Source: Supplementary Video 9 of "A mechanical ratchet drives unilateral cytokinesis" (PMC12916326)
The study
The authors ask how early zebrafish embryo cells divide with an open-ended contractile actin band instead of a closed ring. They film the band in living embryos, cut it with a laser and measure the mechanics of the cytoplasm.

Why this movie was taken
To look at the embryo surface beside the contractile band and to cut the band there by laser ablation. One panel, grey, labelled actin (elsewhere in the paper actin is marked with fluorescent utrophin; the exact line here is not stated). The vertical strip in the middle is the contractile band. No drug treatment is mentioned. The methods describe line cuts across the band, typically 20 µm long, and single confocal planes every 200-300 ms for ablation films. The printed clock runs from 00:00 to 00:20, probably min:s, though units are not printed. Scale bar 20 µm. Title text overlays the start, and on-screen headings give the authors' interpretation. The moment and position of the cut are not stated.

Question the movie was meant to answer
What does the surface next to the band look like, and does it change when the band is cut, and if so where?

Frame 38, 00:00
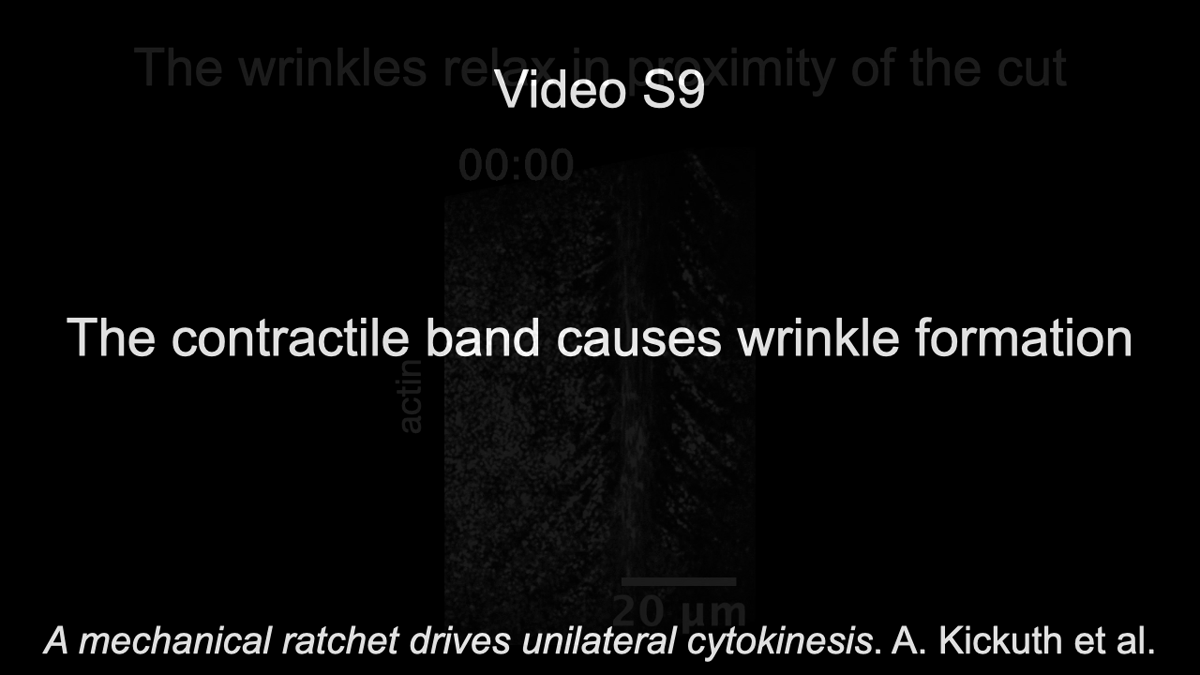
The cell is an early zebrafish blastomere, a very large cell whose cleavage is incomplete because its cytoplasm sits on yolk. From other work, it divides with a band of actin and myosin II that has free ends instead of closing into a ring. Myosin pulls the filaments past one another, so the band shortens along its length and pulls the surface inward, and its tension must be borne by the surrounding cortex and cytoplasm.

Here the band appears intact, with actin in fine strands aligned along its axis, as expected for a structure that pulls lengthwise, and no gap is visible. Farther away, the cortex carries scattered actin puncta, perhaps microvilli or small surface folds. Beside the band, actin lies in oblique rows, clearest on one flank and fainter on the other. These are probably the wrinkles: a shortening band would compress the attached surface along its own axis, buckling it into folds that run outward. Cortical flow aligning actin, or one confocal plane grazing a sloping furrow, could also give rows.

The cut tests this. If band tension maintains the folds, they should flatten after severing, and where they do so shows how far the tension is transmitted. The title fade dims the actin signal, so its level cannot be judged yet.

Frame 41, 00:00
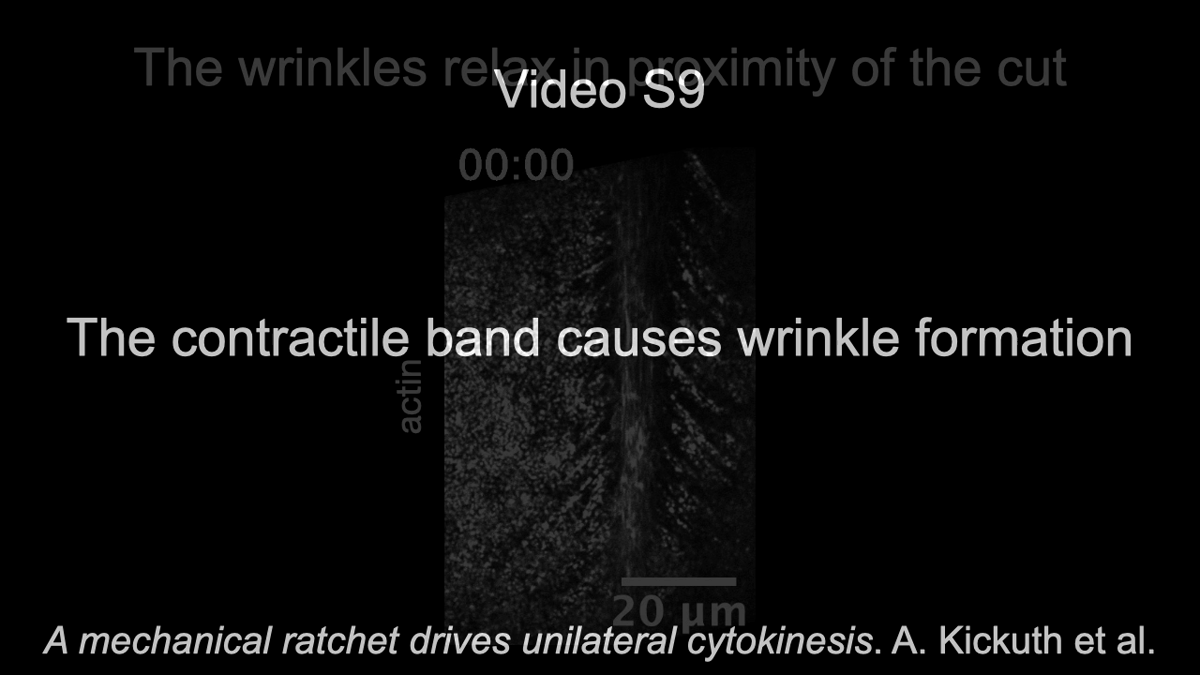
The band and the surface beside it have not visibly changed. The clock still reads 00:00, and the signal rises everywhere only because the title is fading, so this is not actin assembly. The band remains continuous, with lengthwise strands and an uneven, denser patch of actin partway along it, and no cut is evident.

The cortex is now easier to read. Punctate rows lie on both flanks and slope away from the band in the same direction along its axis, like a herringbone. This roughly mirrored pattern makes a simple tilt of the focal plane less likely as the whole cause. It also suggests a refinement: if the band slides lengthwise past the cortex as it shortens, it would shear both flanks and fold them obliquely, not straight outward. That is a guess, since no sliding is visible yet. The actin-poor margins beside the band may be furrow slopes lying outside the confocal plane.

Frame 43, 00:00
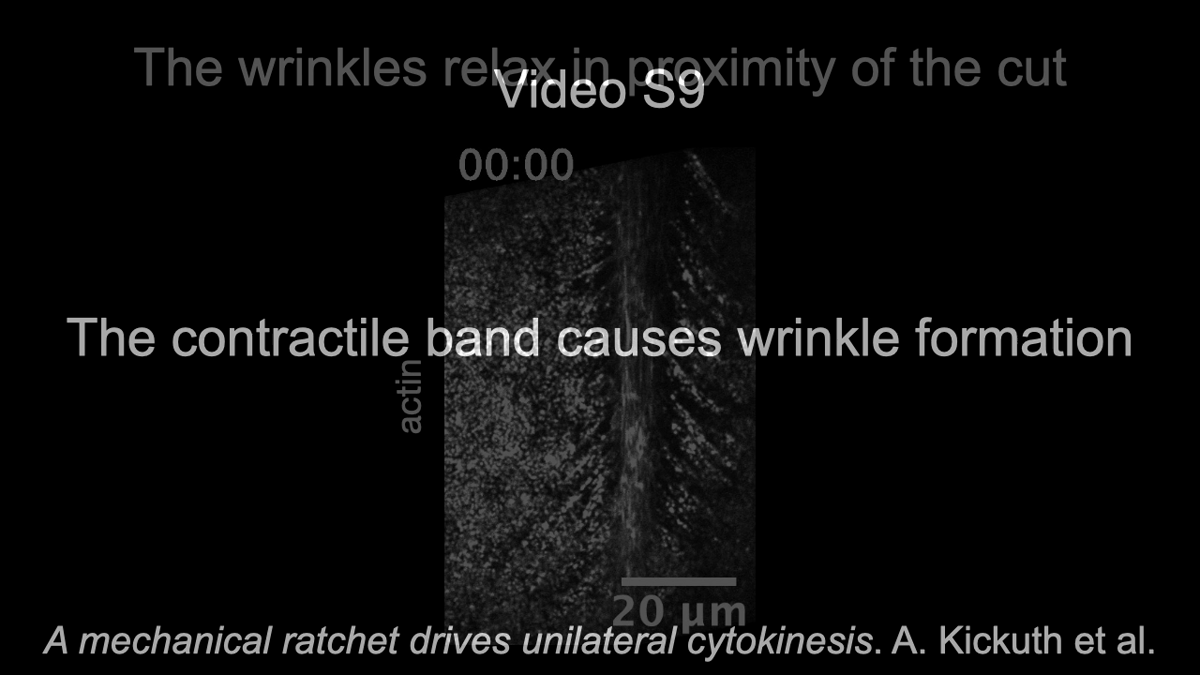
The band and its neighbouring cortex show no change, and because the clock still reads 00:00 this is probably the same image brightening as the title fades. The constancy therefore says nothing about how stable the folds are. The band's actin strands remain continuous, with no sign of a cut.

The clearer view does help define the starting state. On the flank with the wider view, the actin puncta line up in oblique rows only within roughly 10 µm of the band, and farther out they lie scattered without clear alignment. The band's mechanical influence on the cortex may therefore fade over that distance, as expected if cortex and underlying cytoplasm resist the deformation locally. Less of the other flank is in view, and the title still dims it, so the reach of its rows is harder to judge here. The rows probably mark puncta gathered on fold crests, with the darker gaps as troughs below the focal plane, so loss of alignment would be the sign of relaxation to look for after the cut.

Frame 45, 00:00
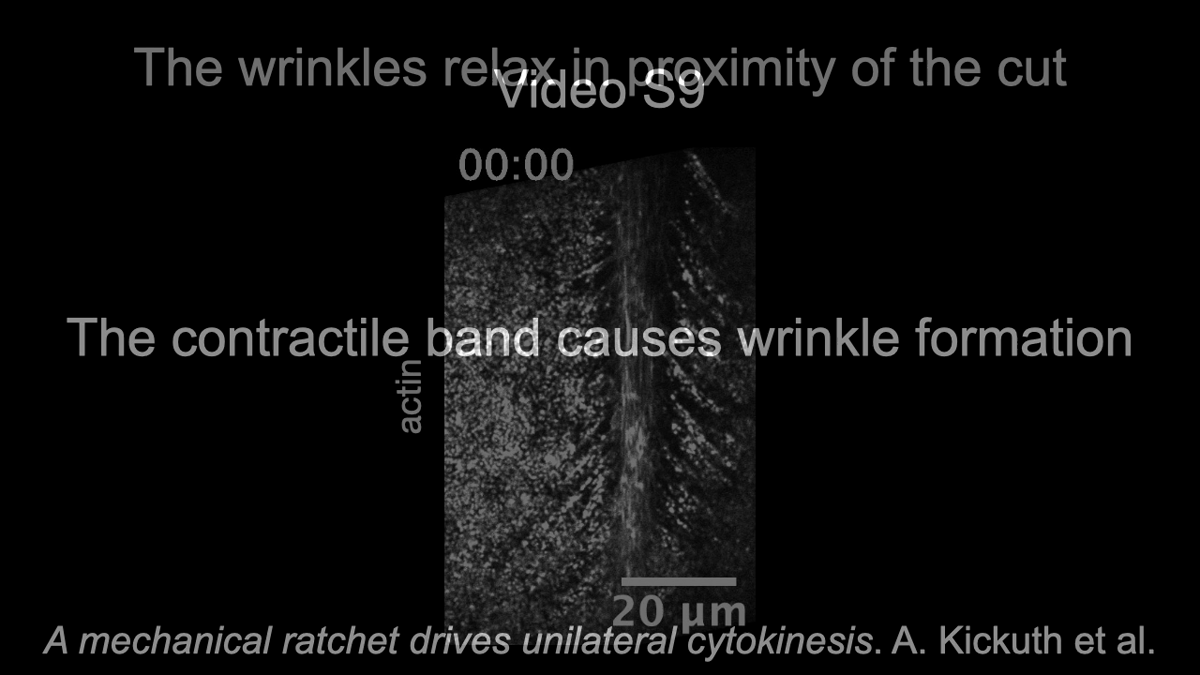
The band and the cortex beside it still show no visible change. The clock remains at 00:00 and the same actin pattern simply brightens as the title fades, so this is still the uncut starting state and gives no information about fold stability or band shortening.

One feature is now easier to judge. On the more widely viewed flank, the oblique actin rows are most distinct in two stretches: beside and just past the denser actin patch in the band, and again about 30 µm along the band on the other side of the patch. On the opposite flank they recur along much of the visible length. Neighbouring rows lie only a few micrometres apart. If they are buckles, that fine spacing would probably reflect a thin, bendable cortex held by the cytoplasm beneath it. The uneven rows could mean that the band compresses the surface more strongly in some stretches, but local differences in focal height could produce the same pattern.

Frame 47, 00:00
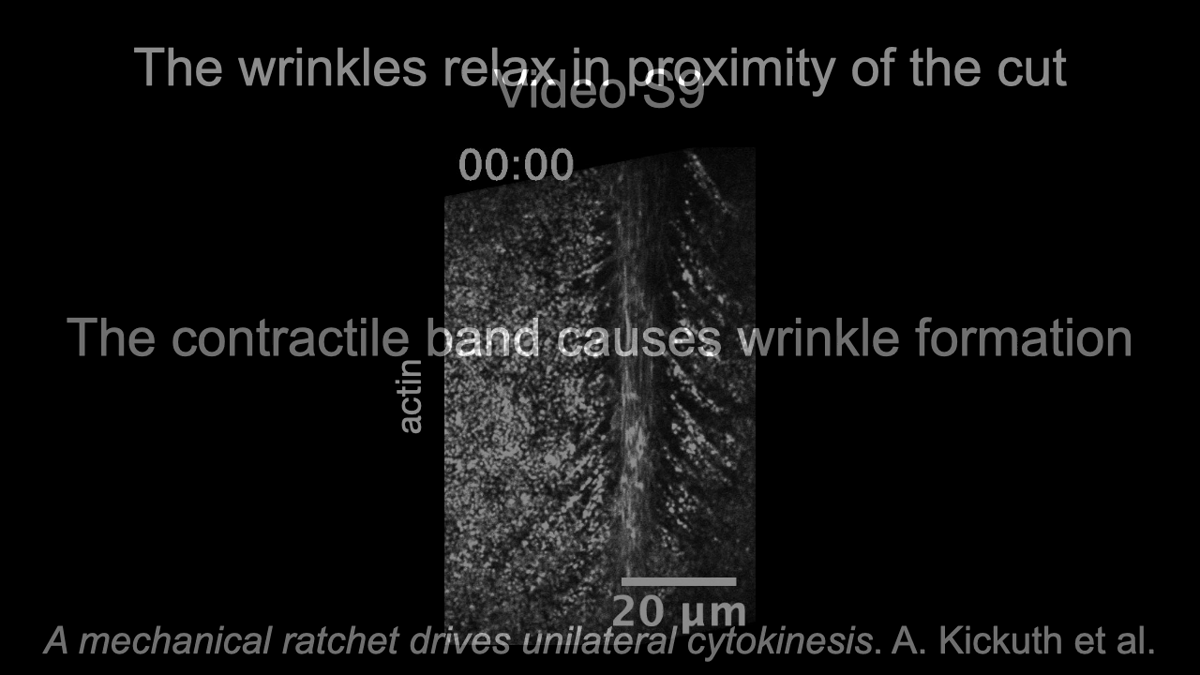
The band and its flanking cortex did not visibly change. The clock is still at 00:00, and the same band strands, denser patch and oblique rows of puncta only brighten with the title fade. The band is still uncut, so the on-screen statement about relaxation has not yet been tested, and this interval says nothing about how stable the folds are.

The herringbone does allow a sharper prediction from the shear idea. Wrinkles in a sheared sheet run along the direction of stretch, so if the band drags the cortex on both flanks, the chevrons should point the way the band is sliding, with the folds trailing outward behind it. Cutting the band should then release that drag, and the rows should lose their alignment first where the severed band recoils. This is still a guess, because neither sliding nor recoil has been seen.

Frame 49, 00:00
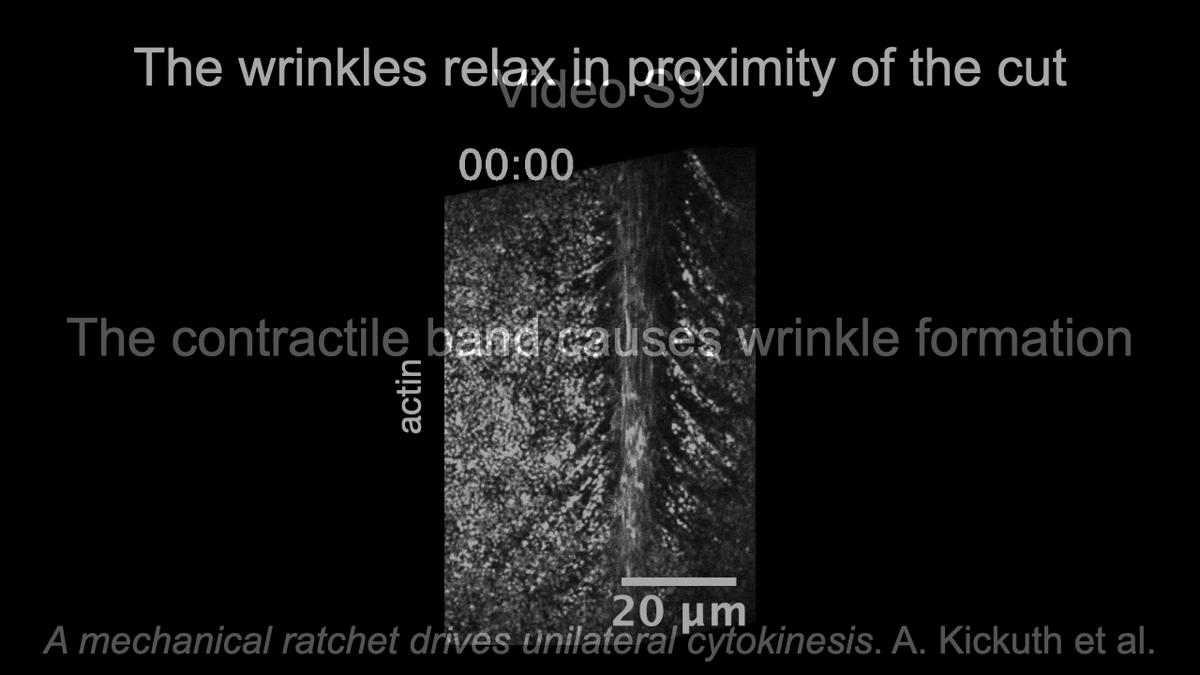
The band and its flanking cortex have not visibly changed. The clock still reads 00:00, and the same puncta, lengthwise strands and dense actin patch keep their places while the title fades. The band is still uncut, so neither its tension nor the stability of the folds has been tested.

The clearer view does show that the folds reach farther on the narrower flank than on the wider one: some of its oblique rows run about 15 µm from the band, almost to the crop edge. The band's influence may therefore extend farther there, perhaps because tension or cortical stiffness differs between the two sides. Alternatively, a slight tilt of the confocal plane could keep more of the fold crests in focus on that side. After the cut, each flank should be compared with its own starting pattern.

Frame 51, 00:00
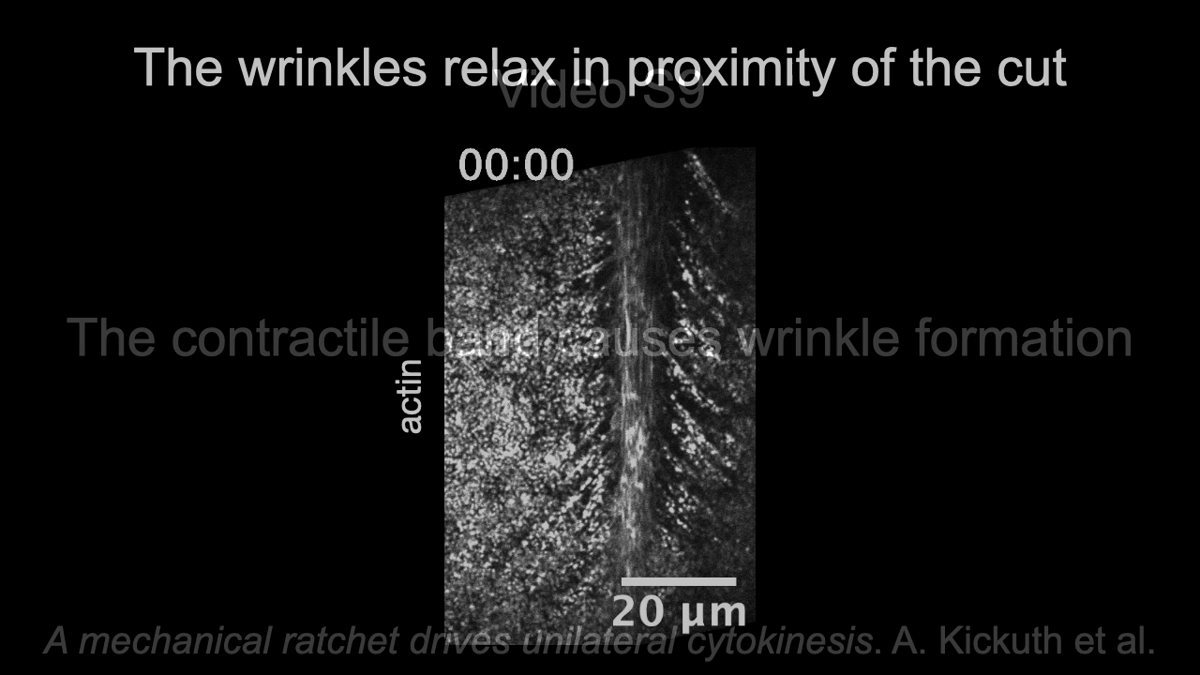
The band and its flanking cortex have not visibly changed. The clock still reads 00:00, and the strands, dense actin patch and oblique rows of puncta hold their places as the title fades, so the uncut band still gives no measure of its tension or of fold stability.

The starting pattern does add one constraint to the shear idea. A band shortening toward its own midpoint should drag the cortex in opposite directions on either side of that point, so the herringbone should reverse there. Here the folds keep the same slant along the visible band, including on both sides of the dense actin patch. If shear makes the folds, that patch is probably not where the band converges, and this view probably covers only one side of the midpoint. Uniform flow of the cortex along the band could also give a single slant.

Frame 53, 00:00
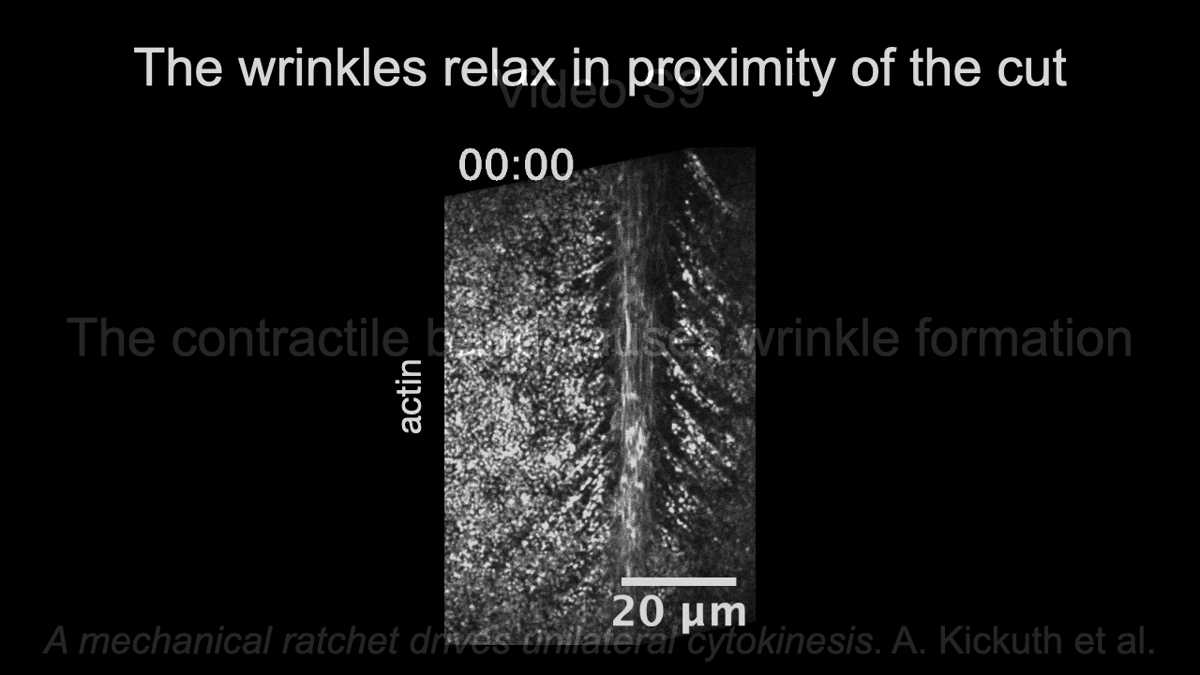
The band and its flanking cortex have not visibly changed. The clock still reads 00:00, and the strands, dense actin patch and oblique rows keep their places as the title fades, so the band is still uncut and its tension untested.

One feature of the starting state bears on the shear idea. Where the chevrons open, past the dense patch, the band's actin grows faint and the oblique rows beside it also become short and indistinct. If the band is tapering toward a free end there, that end would be drawn toward the midpoint as the band shortens, and the chevrons would point toward the midpoint, as the slant here would require. The fading of band and folds together would also fit the band being their cause. However, both could simply leave the single confocal plane where the surface curves away, so this remains a guess.

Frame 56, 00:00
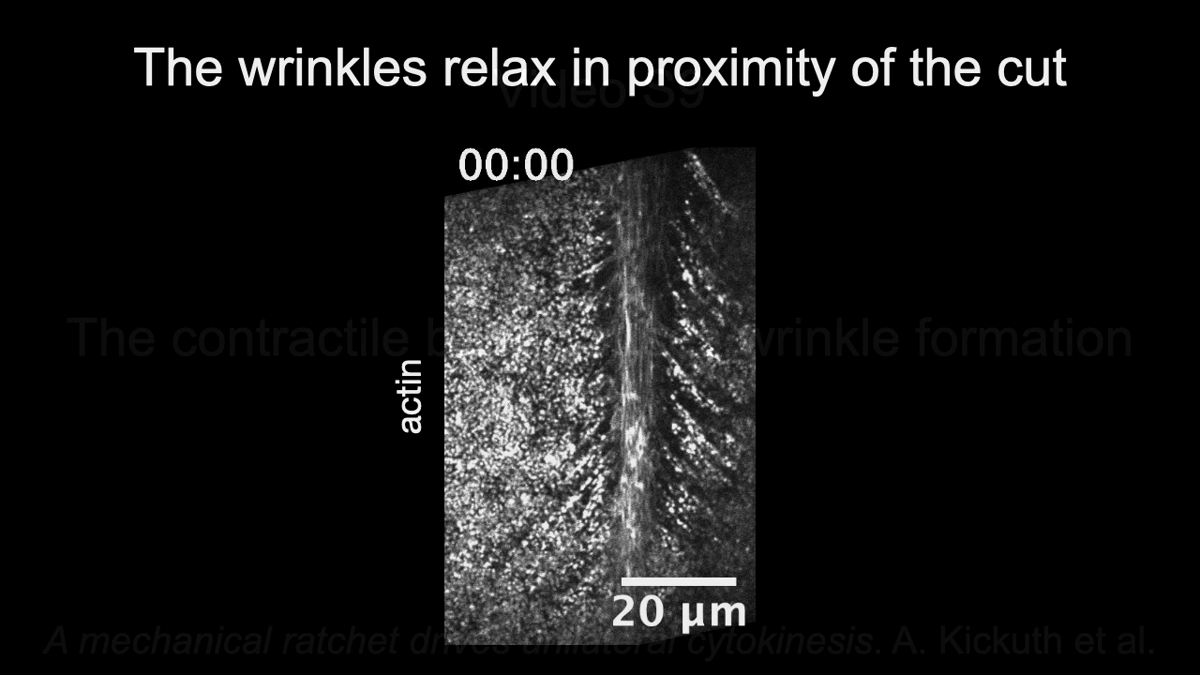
The band and its flanking cortex have not visibly changed. The clock still reads 00:00, and the same strands, dense actin patch and oblique rows of puncta only become clearer as the title finishes fading. The band is still uncut, so its tension and the stability of the folds remain untested.

The band and cortex do contrast in form. Most of the band's actin strands run nearly straight along its axis, whereas the cortex beside it appears folded. That would fit a band held taut while the attached surface is compressed, though filaments can also stay straight through bundling without much tension. The cut could separate these possibilities: a taut band should spring apart within seconds, leaving a gap wider than the laser damage, and its strands may then slacken or become wavy. A merely bundled band should barely open.

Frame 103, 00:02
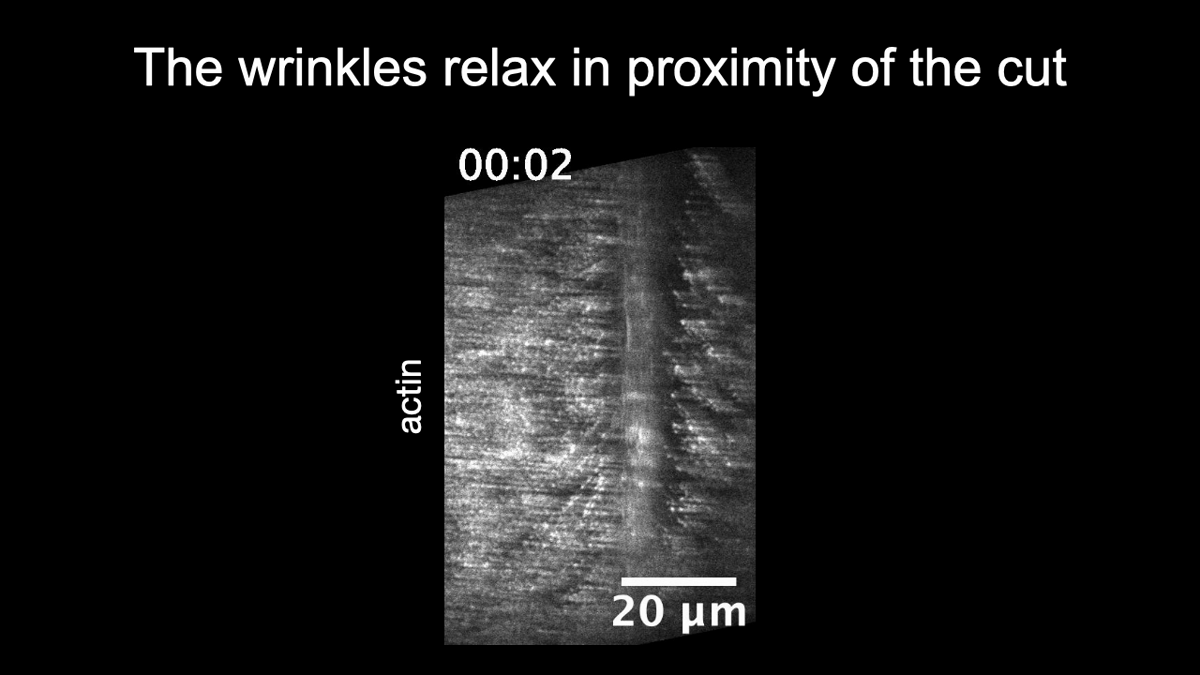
The band is sliding slowly along its own axis and dragging the cortex beside it. Between 00:00 and 00:01 its strands and the nearest folds on both flanks shift together by about 0.15 µm, away from the end where the band fades, while cortex about 15 µm away moves half as far and cortex about 25 µm away stays still. That is roughly 0.1 µm/s, too slow to notice by eye, and the still outer cortex rules out drift of the whole embryo. The direction is the one in which the chevrons point, so the movement supports the shear idea, although it does not prove that shear made the folds. The folds themselves are stable over this time.

At 00:02 the actin suddenly smears sideways across the whole field, even far from the band. This is probably a scan disturbance around the laser cut, so the lost strands and puncta are not evidence of actin disassembly or fold relaxation. Beneath the smear, the dense patch stays in place and some oblique rows remain near it, and the band shows no clear gap or recoil.

